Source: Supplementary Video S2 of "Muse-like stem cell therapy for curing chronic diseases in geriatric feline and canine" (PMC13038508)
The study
The authors treat umbilical cord mesenchymal stem cells with five small molecules to enrich cells carrying the surface marker SSEA3 ("Muse-like" cells), test their differentiation in culture, and give them to one cat and one dog with chronic disease.

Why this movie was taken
It belongs to the mesodermal (cardiac) differentiation test of the enriched canine cells. Cells were kept in suspension with 5'-azacytidine for 3 days, plated on laminin, then given successive growth-factor mixes for about 2 to 4 weeks. The supplement calls it a time-lapse and mentions cardiac troponin I fluorescence, but the two frames seen look like a single transmitted-light (phase-contrast type) view with no fluorescent channel. Scale bar 200 µm. Frame interval, real duration and day of culture are not stated; no clock is printed.

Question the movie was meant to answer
How do the cells and any multicellular structures in this culture look and behave over time under cardiac induction?

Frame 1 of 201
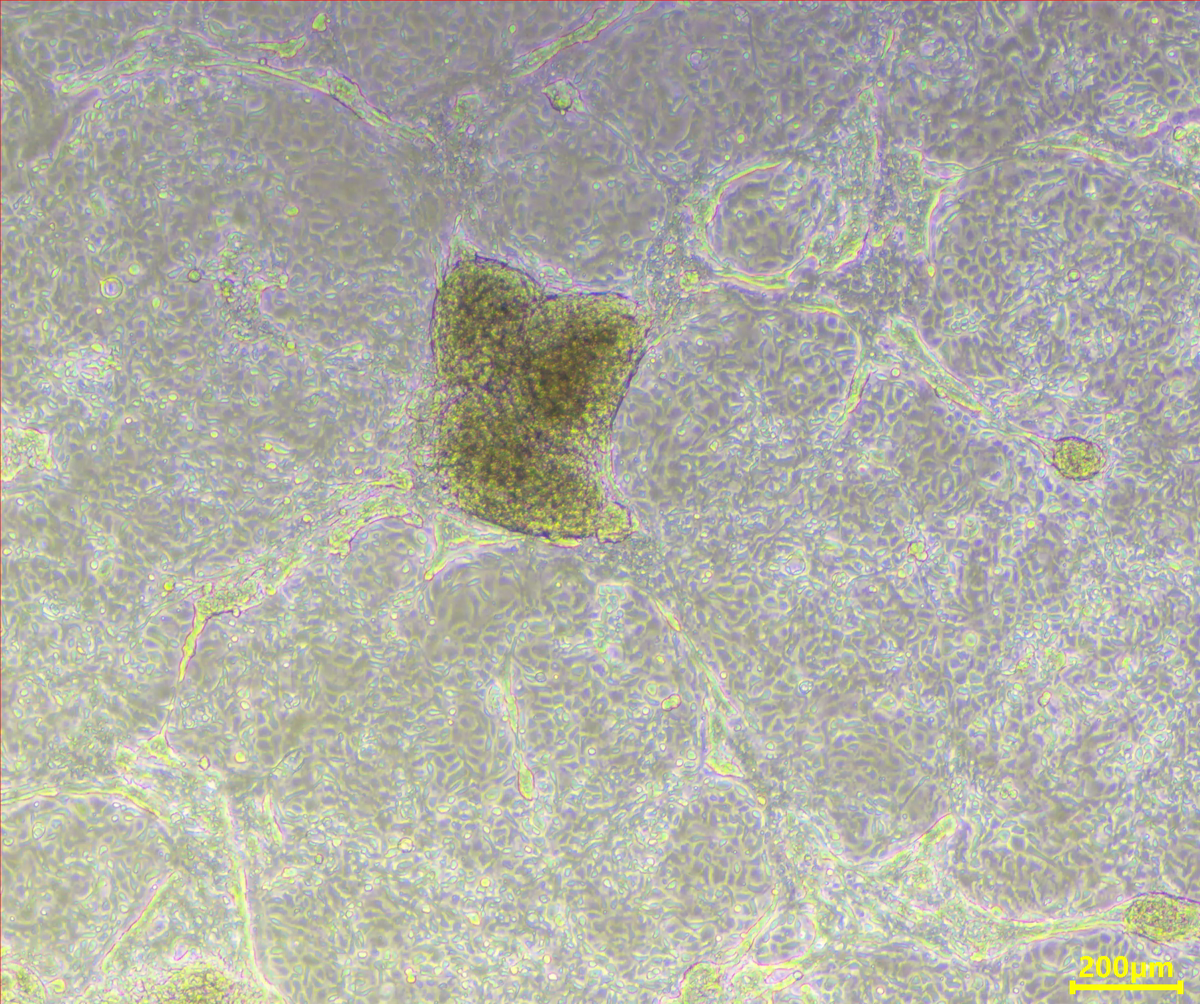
These are probably canine umbilical cord stromal cells, enriched for SSEA3 and pushed toward heart muscle. 5'-azacytidine blocks DNA methylation and can release silenced muscle genes; laminin then gives the cells a matrix to grip through integrins while growth factors steer their fate. In cardiac cultures generally, maturing cells build sarcomeres, cycle calcium and couple through gap junctions, so that a patch can shorten in rhythm. The movie can test whether anything here moves like that, or whether cells only migrate and condense.

At the start, the cells have organised at two levels. Most form a confluent sheet of closely packed, largely polygonal cells, with few gaps. Others have piled into multicellular cords and compact aggregates, the largest roughly 350 by 500 µm and thick enough to block much of the light. Its lobes suggest that several spheroids fused, perhaps ones formed in suspension. Cords run from its corners across the sheet, and others end in smaller aggregates about 100 µm wide; one curves around a patch of sheet. This layout, with drawn-out corners, suggests that actomyosin tension and cell-cell adhesion are gathering cells into nodes. One still frame shows neither beating nor cardiac identity.

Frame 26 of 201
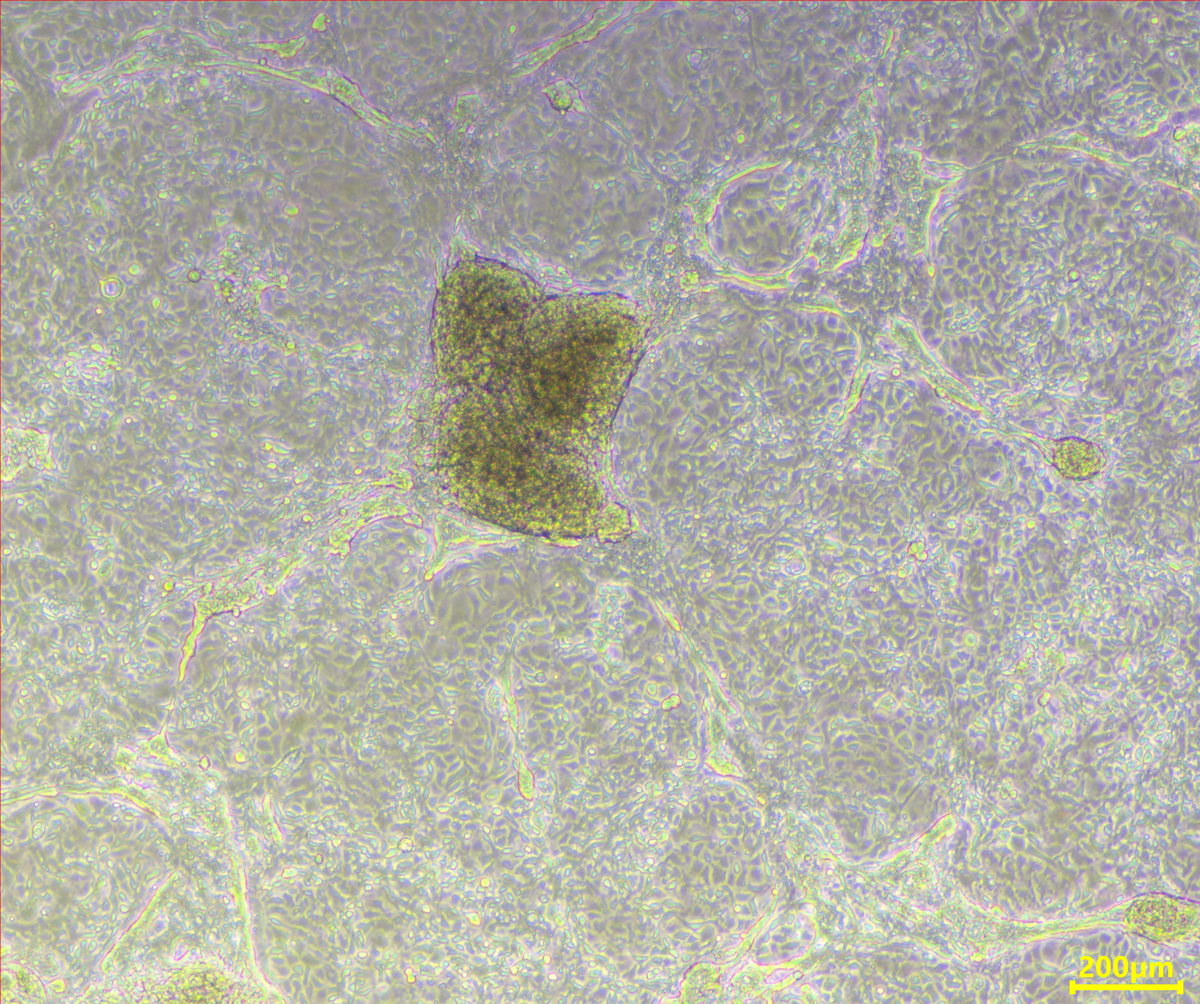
The culture holds still over this interval: the large aggregate keeps the same outline, the cords keep their course and anchor points, and individual cells in the sheet, even the loosely attached rounded ones, stay beside the same neighbours. The cords may still be under tension, but if so, pull and adhesion to the laminin are balanced, with no net shortening.

Stromal cells in culture typically crawl roughly tens of micrometres per hour, so this lack of rearrangement probably means that only seconds to minutes have passed, although crowding could also slow them. If the interval is that short, migration and condensation are too slow to be tested here, while a heartbeat-like contraction would be fast enough to show. Neither the aggregates nor the cords visibly shorten and relax at the moments sampled. Brief or very small twitches could fall between them, and stillness does not rule out early cardiac gene expression before working sarcomeres form.

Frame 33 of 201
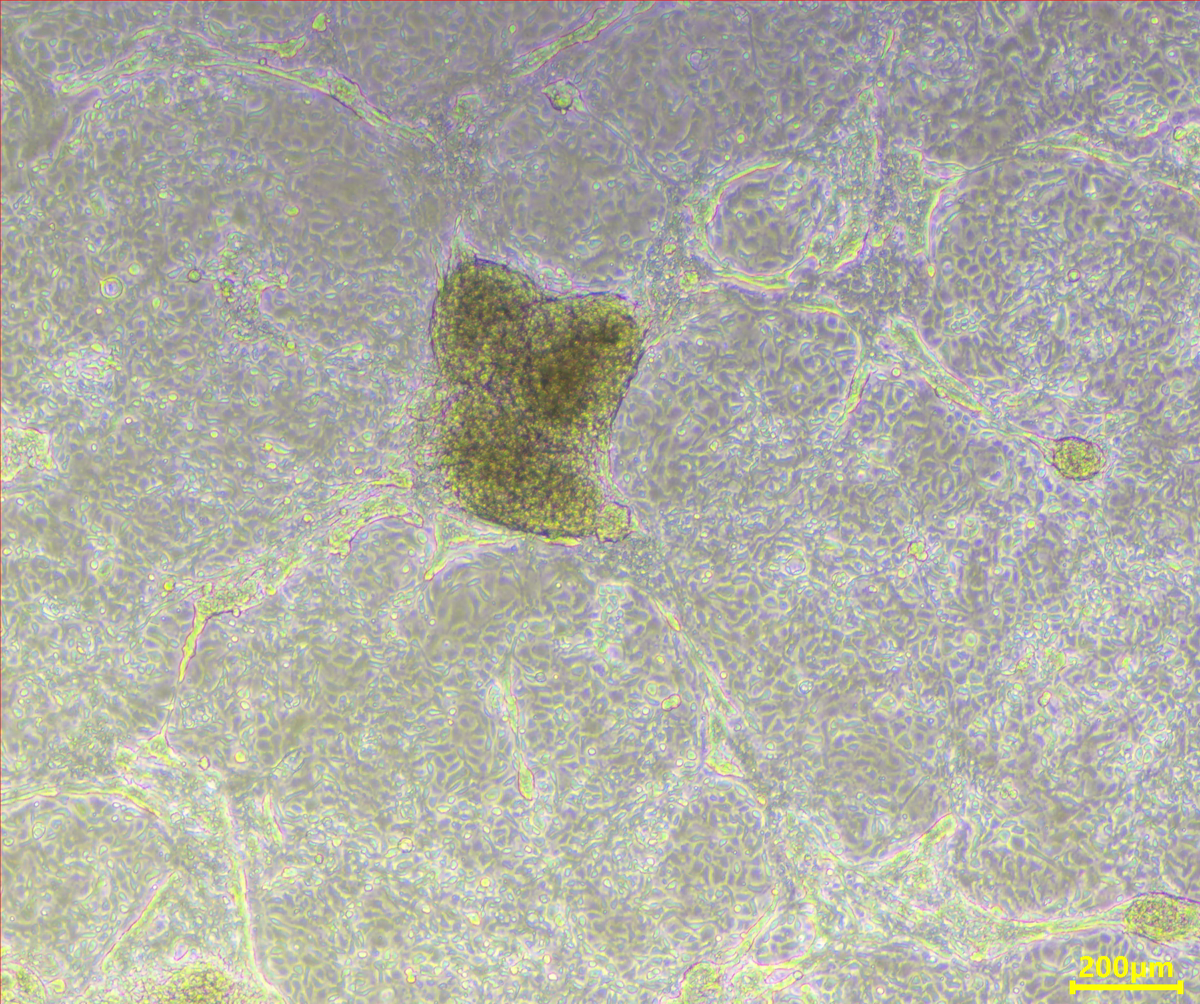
Contraction starts outside the large aggregate and reaches it last. At frame 27 two other clusters shorten: an aggregate cut off by the field's edge, in the cords beyond the large mass's lower-left corner, and a spindle-shaped aggregate held in a cord beside the scale bar. Each moves by only about 1 µm or less, peaks near frame 30 and has mostly relaxed by frame 33. The cord between the spindle and the large mass twitches at about frame 30. The large mass begins at frame 32 and reaches about three quarters of its shortening by frame 33, its margins moving inward by roughly 1-4 µm and drawing the cords at its corners with them. The sheet stays put, so this is neither a focus shift nor a stage shift.

Sudden shortening in several clusters fits muscle better than the slow actomyosin tension that probably shaped the cords. If the cells are cardiac, a calcium rise releases troponin's block on actin and myosin, and gap junctions along the cords could have carried excitation into the large mass, though a chance order of independent pacemakers would look the same. Skeletal-type muscle remains possible, since 5'-azacytidine raises both cardiac and skeletal muscle genes in marrow stromal cells (PMC3878477).

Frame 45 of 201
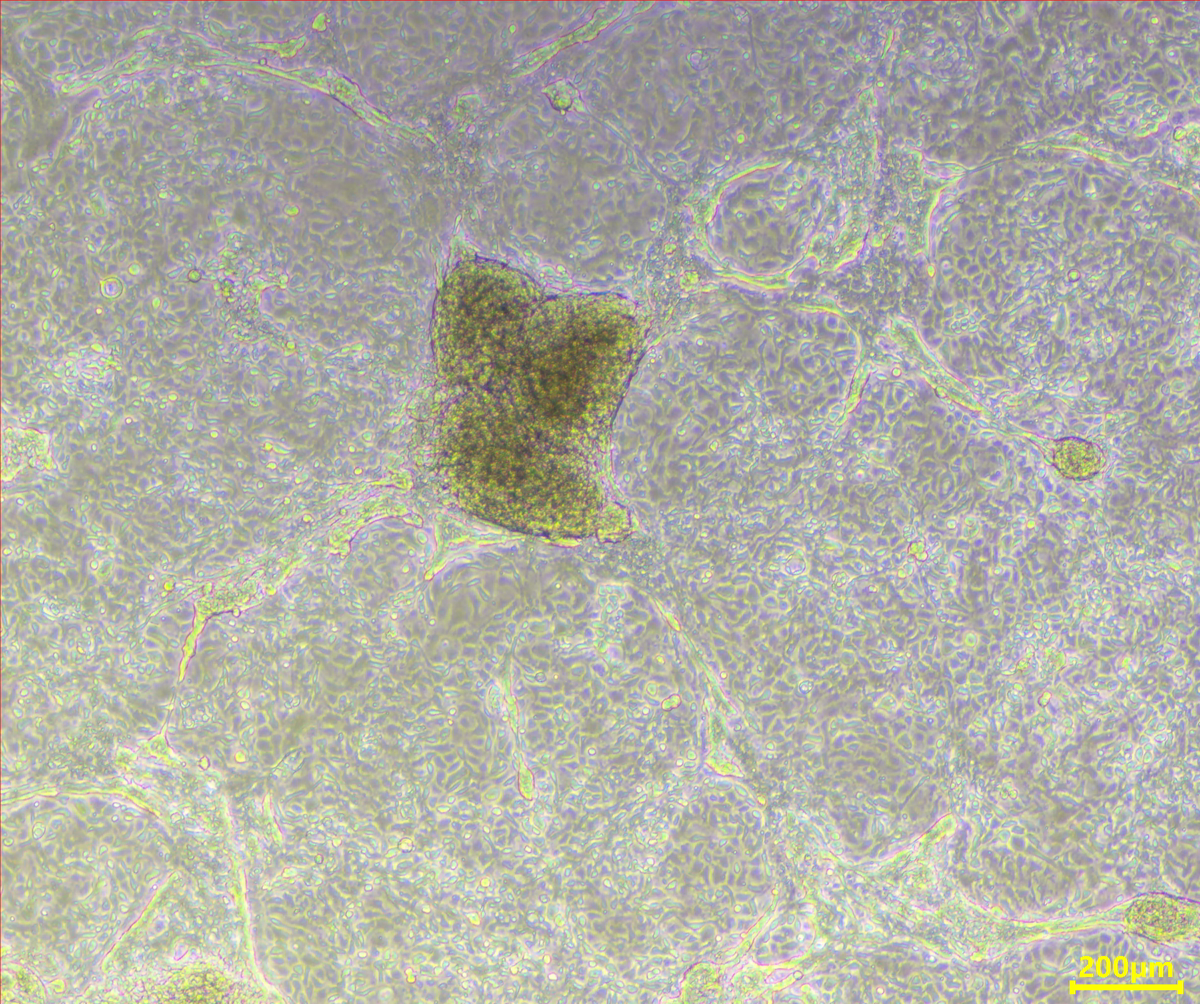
The large aggregate completes its contraction, holds it, then relaxes. Shortening is maximal from about frame 35 to 37, with most margins drawn in by 3-5 µm. Most of the relaxation falls between frames 38 and 42, and only a few per cent remains at frame 45. The lower lobe relaxes slightly ahead of the lobe facing the ring. The cords at the corners are pulled toward the mass by 1-2.5 µm and released with it; the pull fades within roughly 150 µm, and the sheet does not follow.

Two small nodes in the cords beyond the upper edge twitch at frame 33 by under 1 µm. They relax while the large mass is still held short, and one moves away from it, so they probably contract by themselves and are not dragged.

This reversible cycle argues against one-way compaction by stromal actomyosin. If these are cardiac cells, the hold could reflect sustained calcium entry or many cells firing slightly out of step; SERCA and the sodium-calcium exchanger would then clear calcium, so cross-bridges detach, while stretched matrix and cords pull the shape back. One cycle cannot show rhythm, and skeletal-type muscle remains possible.

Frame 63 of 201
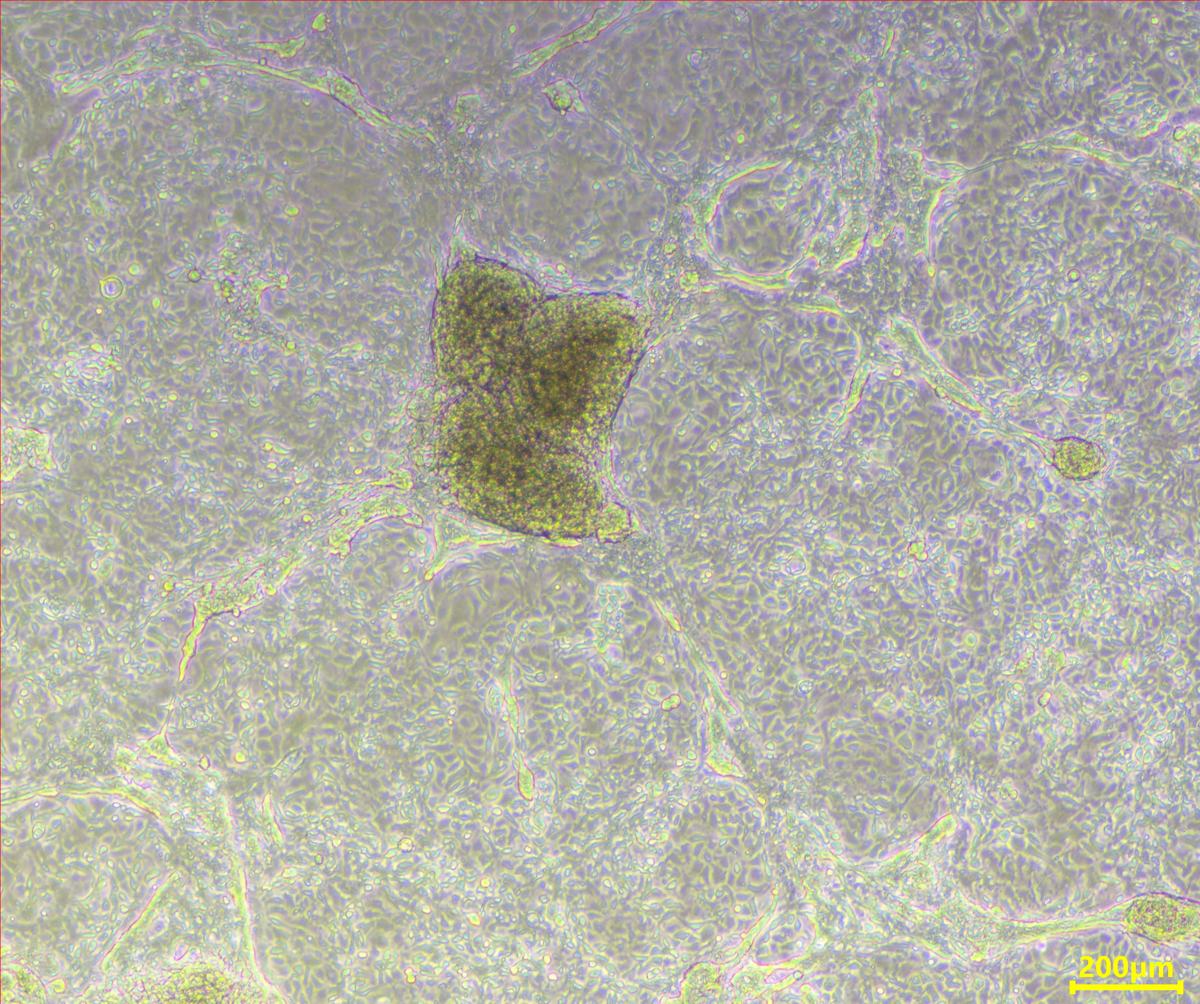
The large aggregate is back at rest: its lobes, dense core and drawn-out corners regain their earlier shape, with only a last few per cent of the shortening fading away. No lasting shortening remains, which further favours a reversible muscle contraction over progressive compaction by stromal actomyosin. The quiet phase now clearly outlasts the few frames that contraction and relaxation took, although the unknown frame interval prevents converting this into a beat rate.

If these are immature cardiac cells, some may be depolarising slowly toward threshold during this pause, through pacemaker (HCN) current and small calcium releases that drive the sodium-calcium exchanger. None of this electrical activity is visible here, and an irregular or externally triggered twitch would leave the same silence.

The cut-off aggregate, the spindle-shaped aggregate and the cord nodes that twitched around the same time are also quiet, so the whole contractile network rests together. The sheet shows neither contraction nor rearrangement; it may lack working sarcomeres or may not be excited. A second twitch is still needed to establish repeated beating, and further ones to judge rhythm.

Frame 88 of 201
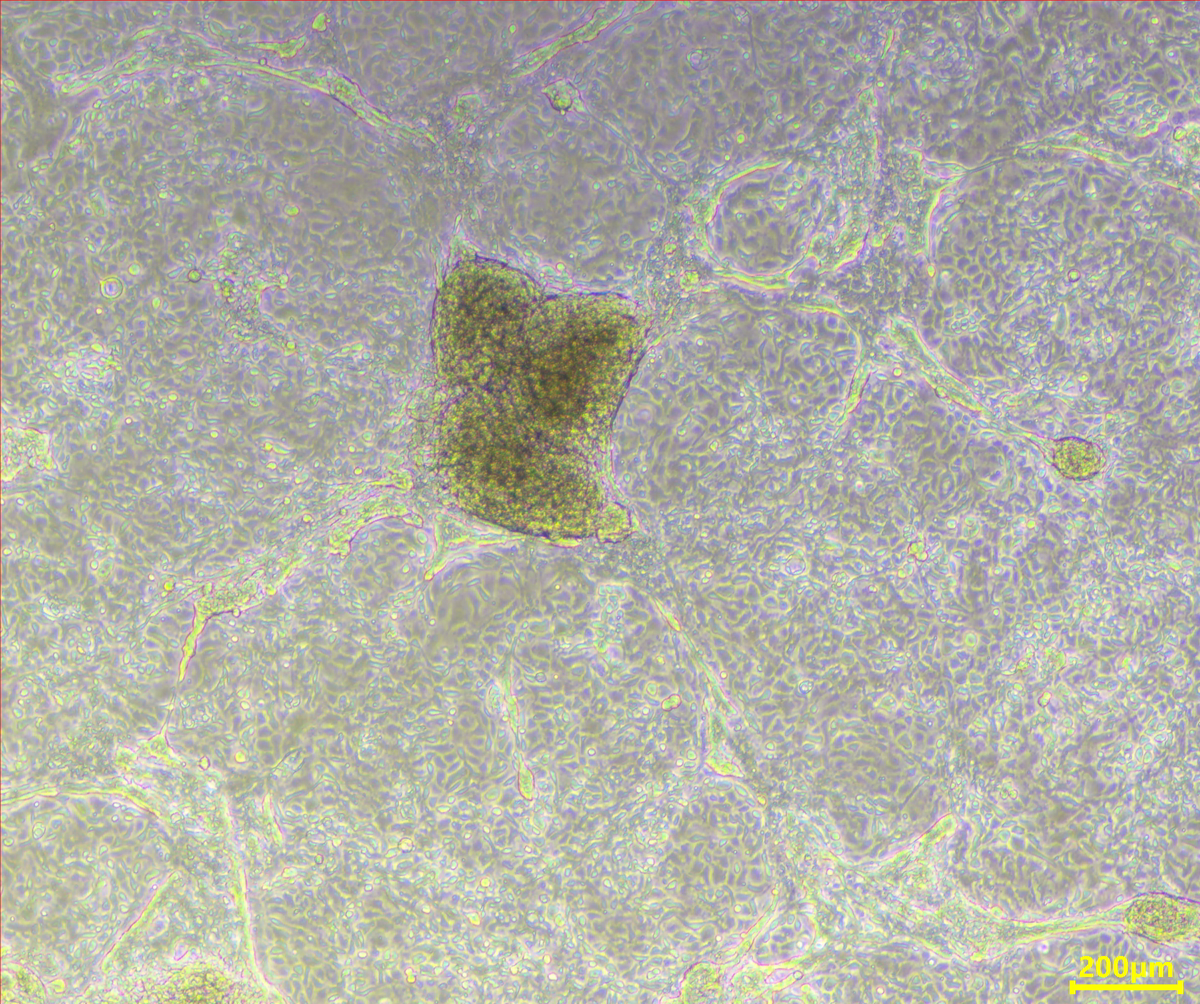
The large aggregate remains relaxed, with the same lobes, corners and dense core, so no second twitch appears at the moments sampled. About 55 frames have now passed since the contraction near frame 33, longer than the quiet stretch that preceded it. If no brief twitch slipped between samples, the mass is firing slowly or irregularly, and its active phase is only a small fraction of the cycle.

In immature cardiac tissue generally, such long pauses can arise when few cells have pacemaker activity and the many quiescent neighbours coupled to them draw off their depolarising current. That could apply here, but a single spontaneous or externally triggered muscle twitch would leave the same silence.

The cords, ring and sheet also keep their positions and neighbours, so tissue remodelling remains undetectable on this timescale. Repeated beating is still unproven.

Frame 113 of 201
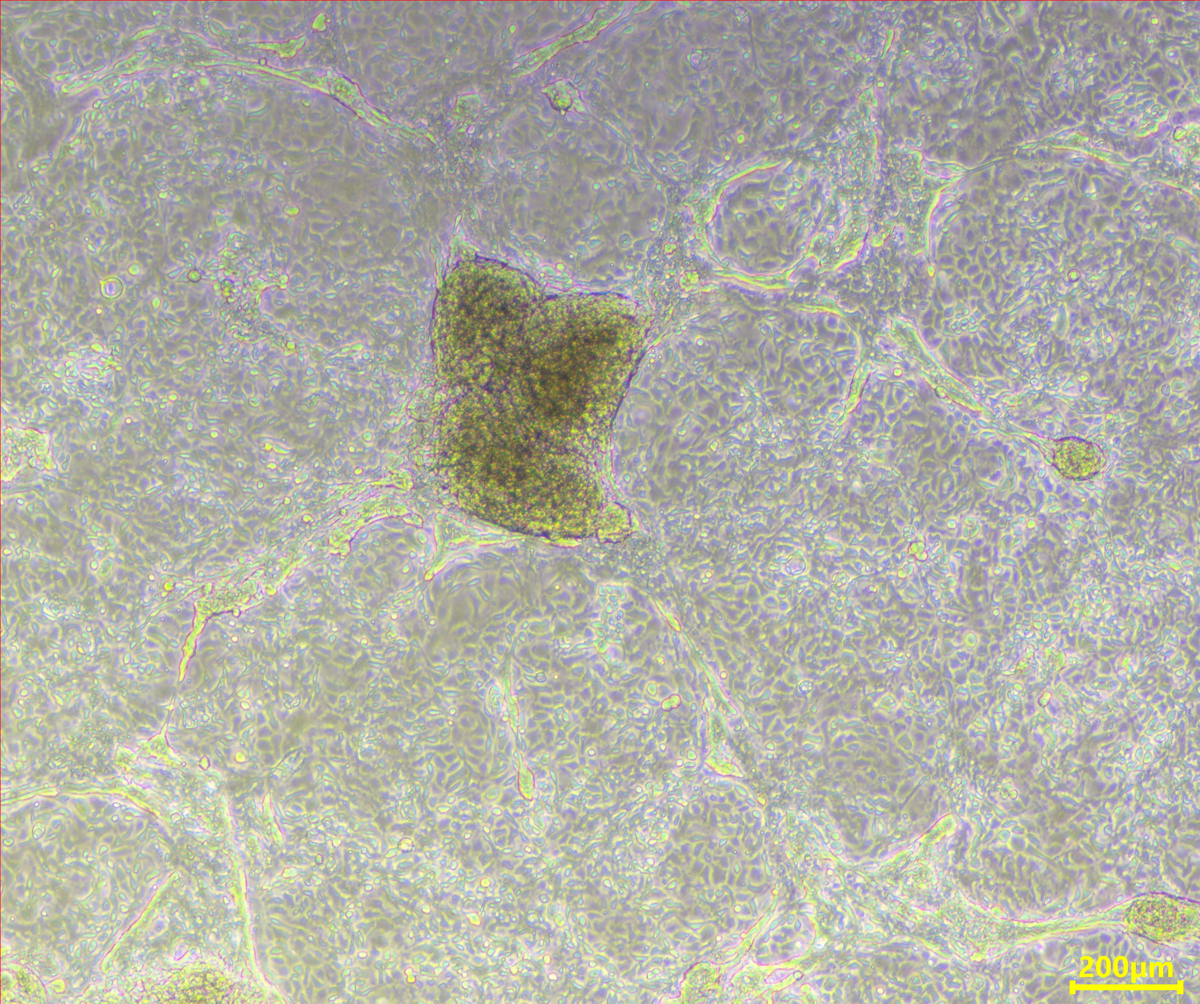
The spindle-shaped aggregate beside the scale bar contracts again while the large aggregate stays at rest. Its second twitch begins at frame 101, peaks at 103-104 and is mostly over by frame 107, about 74 frames after its first. The cells move by only a fraction of a micrometre, in the same pattern as before, and a cell cluster farther along its cord moves with them. This is the first repeated beating in the culture, and it shows that contraction is not unique to the large mass.

The cord between the spindle and the large mass twitches at about frame 105, three or four frames later, yet the large mass does not respond. If the cells are cardiac, excitation may have spread into the cord and failed where a few thin cells meet a large, quiet mass that absorbs their current; in engineered heart tissue, such a mismatch between source and sink limits pacing (PMC6864514). Voltage is not visible, so a purely mechanical tug on the cord is also possible.

The large mass has now rested for about 70 frames since relaxing, with no creeping shortening. The aggregate cut off by the field's edge and the sheet are quiet too.

